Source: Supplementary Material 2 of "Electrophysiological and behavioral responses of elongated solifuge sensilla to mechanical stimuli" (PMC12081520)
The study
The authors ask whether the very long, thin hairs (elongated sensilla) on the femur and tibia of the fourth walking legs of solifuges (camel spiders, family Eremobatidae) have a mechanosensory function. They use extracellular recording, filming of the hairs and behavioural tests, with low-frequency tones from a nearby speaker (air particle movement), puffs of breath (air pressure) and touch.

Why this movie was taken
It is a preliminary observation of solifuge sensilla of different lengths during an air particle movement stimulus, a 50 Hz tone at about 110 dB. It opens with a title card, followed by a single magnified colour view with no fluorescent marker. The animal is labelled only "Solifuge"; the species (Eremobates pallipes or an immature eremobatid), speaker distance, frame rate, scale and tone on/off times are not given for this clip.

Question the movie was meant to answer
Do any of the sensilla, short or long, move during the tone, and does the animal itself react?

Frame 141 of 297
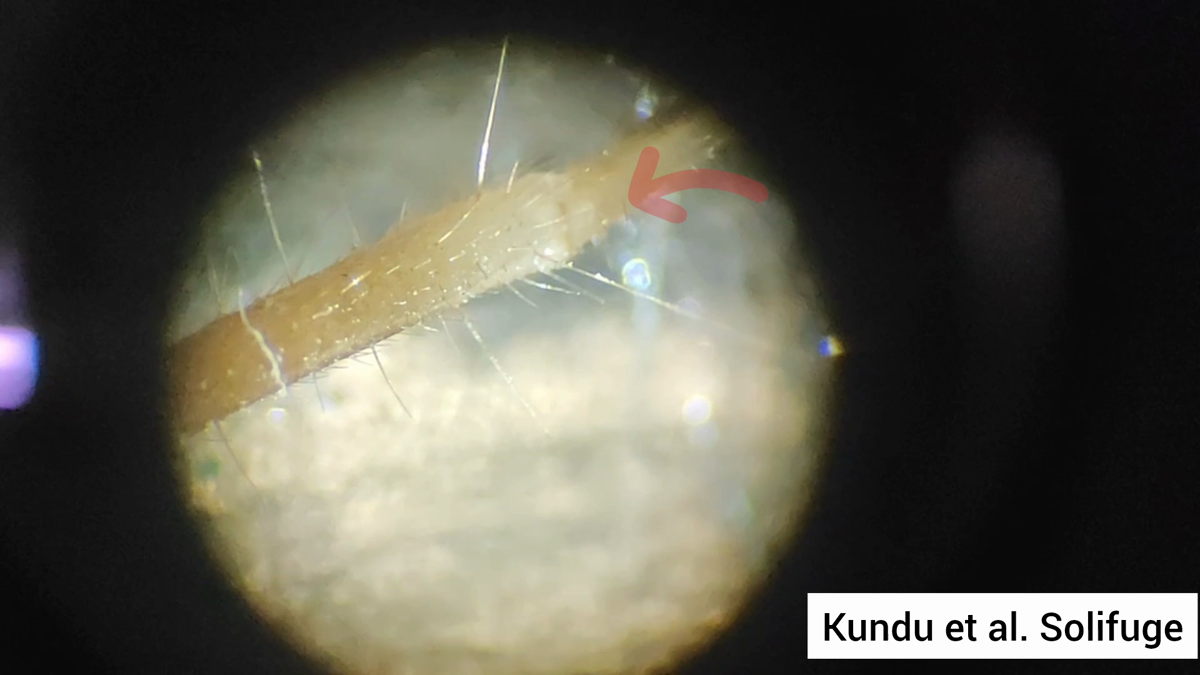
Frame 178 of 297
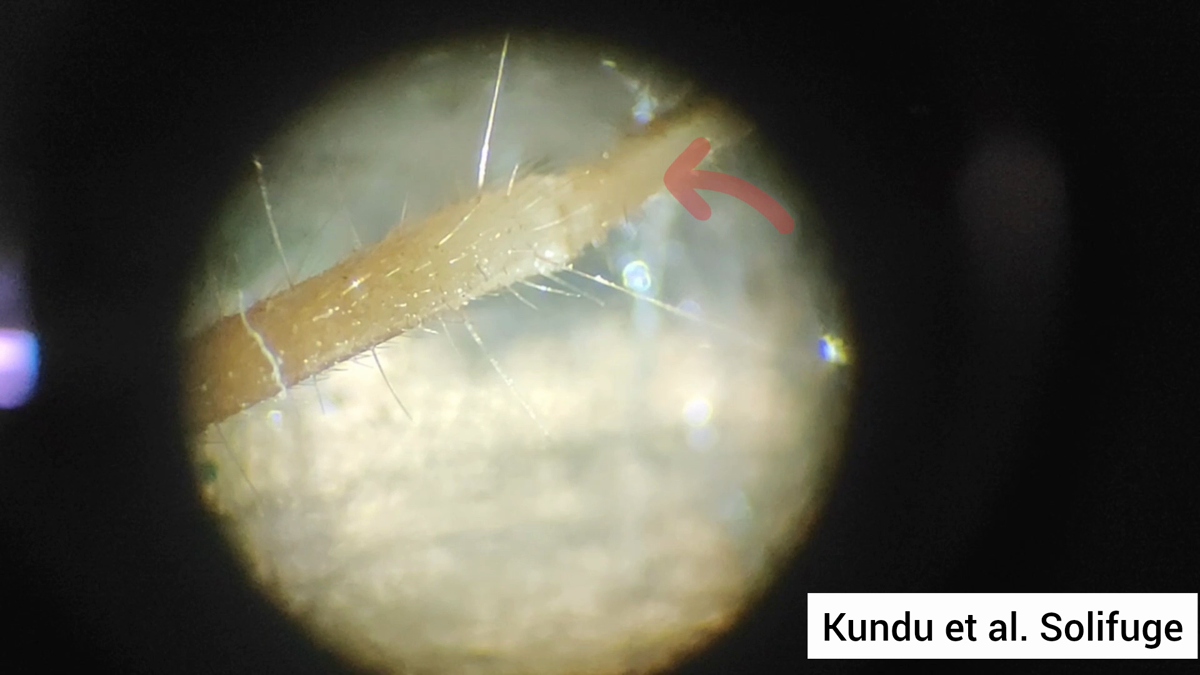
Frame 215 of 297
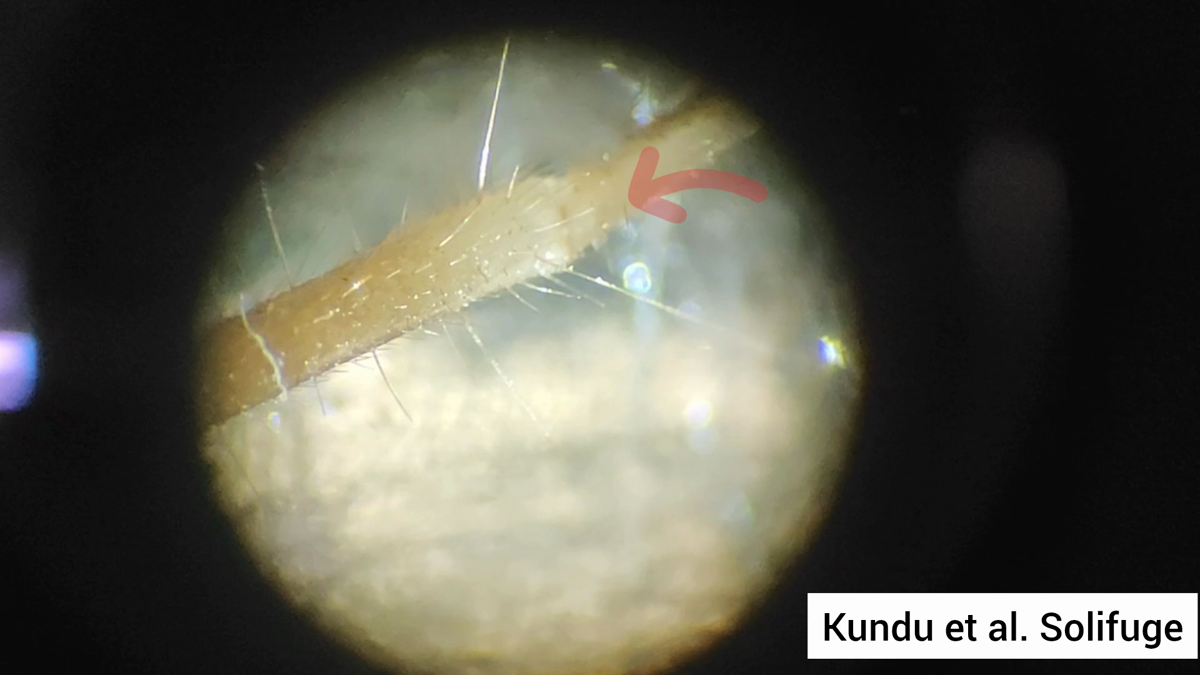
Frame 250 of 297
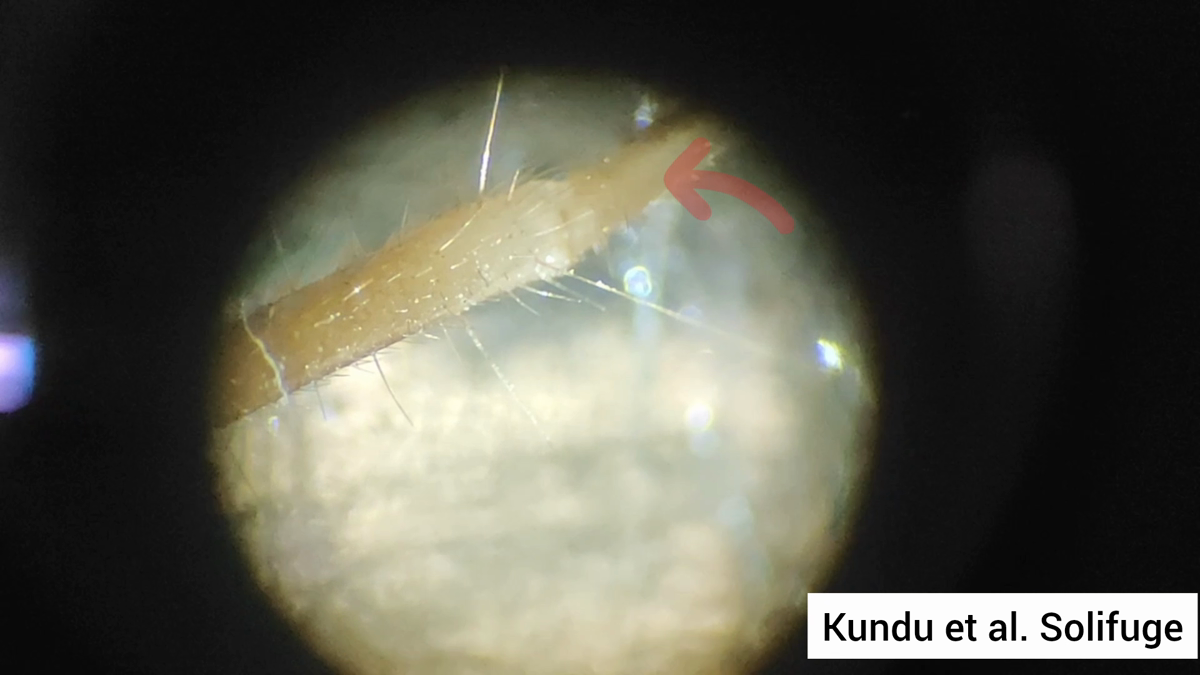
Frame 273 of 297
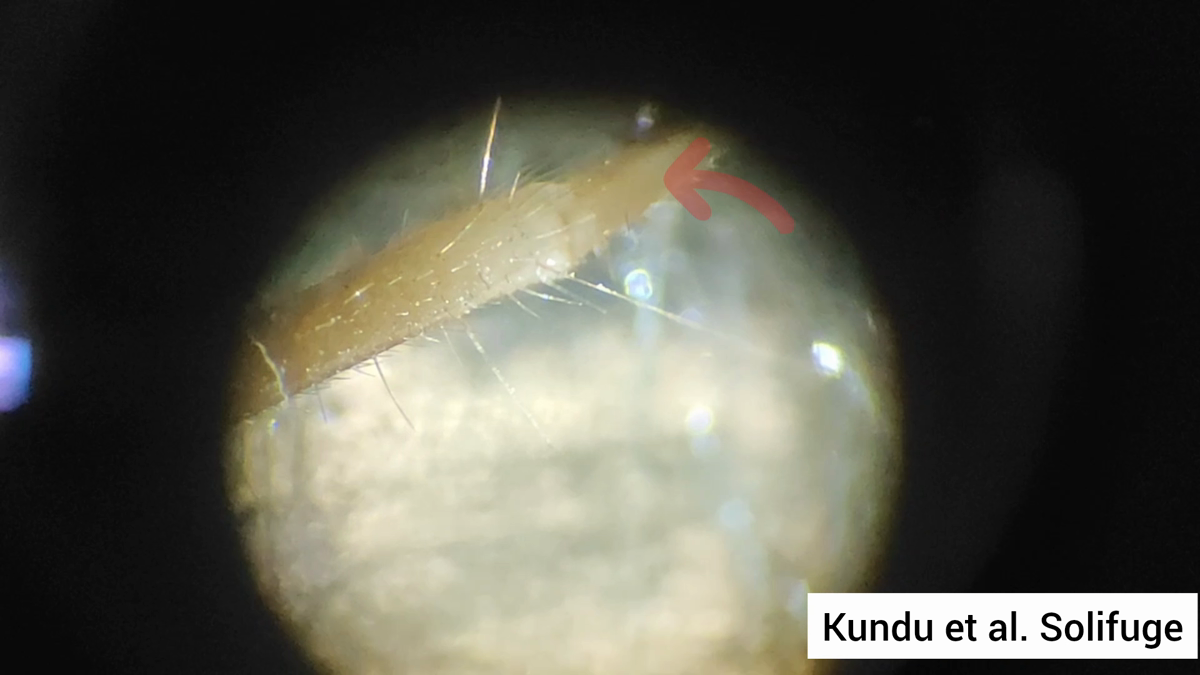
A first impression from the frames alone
One short hair vibrates during the probable tone while much longer sensilla beside it stay still. Seen: the outer shaft alternates between crisp and smeared or doubled while its base stays put. At its widest the swing is about a tenth of the visible hair length. The long hair beside the joint, the visible part of the steep upper shaft and the short neighbours hold their angles, so the whole leg or optics shaking is unlikely. Known: solifuges lack trichobothria, and in spiders compliant hairs are the ones driven by air. Longer shafts should reach into freer air, so the exception is the reverse of what length alone predicts. Inference: this may be a separate, airflow-compliant class of short sensillum overlooked in a study centred on elongated hairs. Alternatives are a damaged or loose socket, or a normal socket set in soft joint cuticle.

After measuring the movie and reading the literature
One short leg hair vibrates during the tone
On a camel spider's leg, one of eight hairs tracked, a short one lying over a joint, starts rocking abruptly at a rhythm that fits the 50 Hz tone, while the other seven show no clear movement; the authors already report that smaller hairs move and the long ones do not.

Two limits come first. There is one clip of one leg, and no file allows a test of the same hair elsewhere, of speaker vibration, or of nerve activity.

Within the clip the observation holds. A short, low-lying hair over the pale joint is still for the first 48 live frames. At frame 140 it begins to rock; it pauses at 252-254 and is steady again from 287. After registration to the leg, its contrast repeats every third frame, with a line at 0.334 cycles per frame that is absent before onset and in a neighbouring patch. A 50 Hz motion filmed at 30 frames per second would appear there, as would several other frequencies; the frame rate is not stated. Displacement grows roughly in proportion to distance from the base, so the shaft turns as a stiff rod by about two degrees each way.

The first reader framed this as short against long. The count corrects that: 1 of 8 tracked hairs moves clearly. Two shorter hairs and three of moderate or similar visible length show no clear motion, nor does the long upright hair. The method recovered an added 0.3-pixel swing on the two hairs tried. Some results go the other way. One long hair toward the lower right has a trace just above noise, at most about an eighth of the target's angle; two others became slightly more jittery, though not at the tone's rhythm; and hairs at the left edge were not tracked. So the long hairs' complete stillness is not proven.

Why this hair? A soft base is the simplest inference, from its setting in joint cuticle, a special socket, or damage. The breath movie hints at position: one pale mark over the joint, looking like a short hair, moves with the puffs while the dark bristles beside it do not. But breath is much stronger, the two clips may show the same animal, and the mark may be partly a shadow. Spider joint hairs with directionally soft sockets report bending, not air. A similar hair shaken incidentally by loud sound would need no air-sensing role, and vibration through the mount remains possible.

The central point is the authors' own. Their supplement names the clip as smaller sensilla moving to 50 Hz, and the Discussion says the elongated ones did not and that other leg sensilla may detect air motion. The literature search found no other solifuge report. What remains is modest: timing, rhythm, pivot and count. Looking at the same position on more legs and animals would separate a fixed compliant hair from a loose one.

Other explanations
1) Damaged or loose socket in this hair (about 25%). For: one mover among 8. Against: only the weak breath-movie counterpart. Not tested.
2) Ordinary seta in soft joint cuticle, or a joint proprioceptor with a directionally soft socket (about 35%, a form of the best explanation). For: it lies over the pale joint; spider tibia-metatarsus joint hairs are 10-100 times softer in one direction (PMC8046691). Against: the spider hairs are ventral; no socket is visible here. Not tested.
3) Leg or mount vibration exciting a resonant hair, not air (about 20% as driver). For: ~110 dB and no vibration control. Against: little beyond no visible leg motion; registration would hide whole-leg shaking, so neighbours' stillness only excludes relative motion.
4) Flow direction (about 15% as the reason the upright hair is still): a hair along the flow is not driven. Against: hairs below the joint lie across the target's swing direction and show no matching motion. Flow direction is not known.
5) Camera shake, refocus, compression or the arrow overlay (under 3%). Against: one hair only, growth along the shaft, rhythm absent before onset and in the neighbour patch; drift continues after it stops.

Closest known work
PMC12081520 (source, opened): same clip, same claim; it uses the plural 'smaller sensilla' and gives no measurement. What is left as new is only the timing, rhythm, pivot and count (1 of 8).
PMC8046691 (opened): spider trichobothria are air-driven with very soft springs; spider joint hairs are proprioceptors with directionally soft sockets. Same: hair at the corresponding leg joint. Differs: spider, ventral hairs, no air test in the passages read.
PMC7423416 (opened in passages): theory that hairs too short to leave the boundary layer are less sensitive to air. Differs: bumblebee model.
PMC3154198 (opened in passages): whip-spider trichobothria receive air-movement signals. Differs: true trichobothria, absent in solifuges.

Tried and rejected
Leg or camera motion: no 0.334 component in the neighbour patch, though whole-leg motion is removed by registration. 'Short hairs move': only 1 of 8 tracked hairs does. A first lock-in at 0.044 cycles/frame was rejected: other hairs carry 0.05-0.12 px there too, from drift. The 0.376 line is also in the neighbour patch and before onset; the 0.286 and 0.046 lines are unexplained. Frames 252-254 as duplicates: frame differences stay 1.1-2.9, so the video runs; the pause may be a break in the tone. Tracks after frame 284 failed from misregistration and were redone on a local patch.

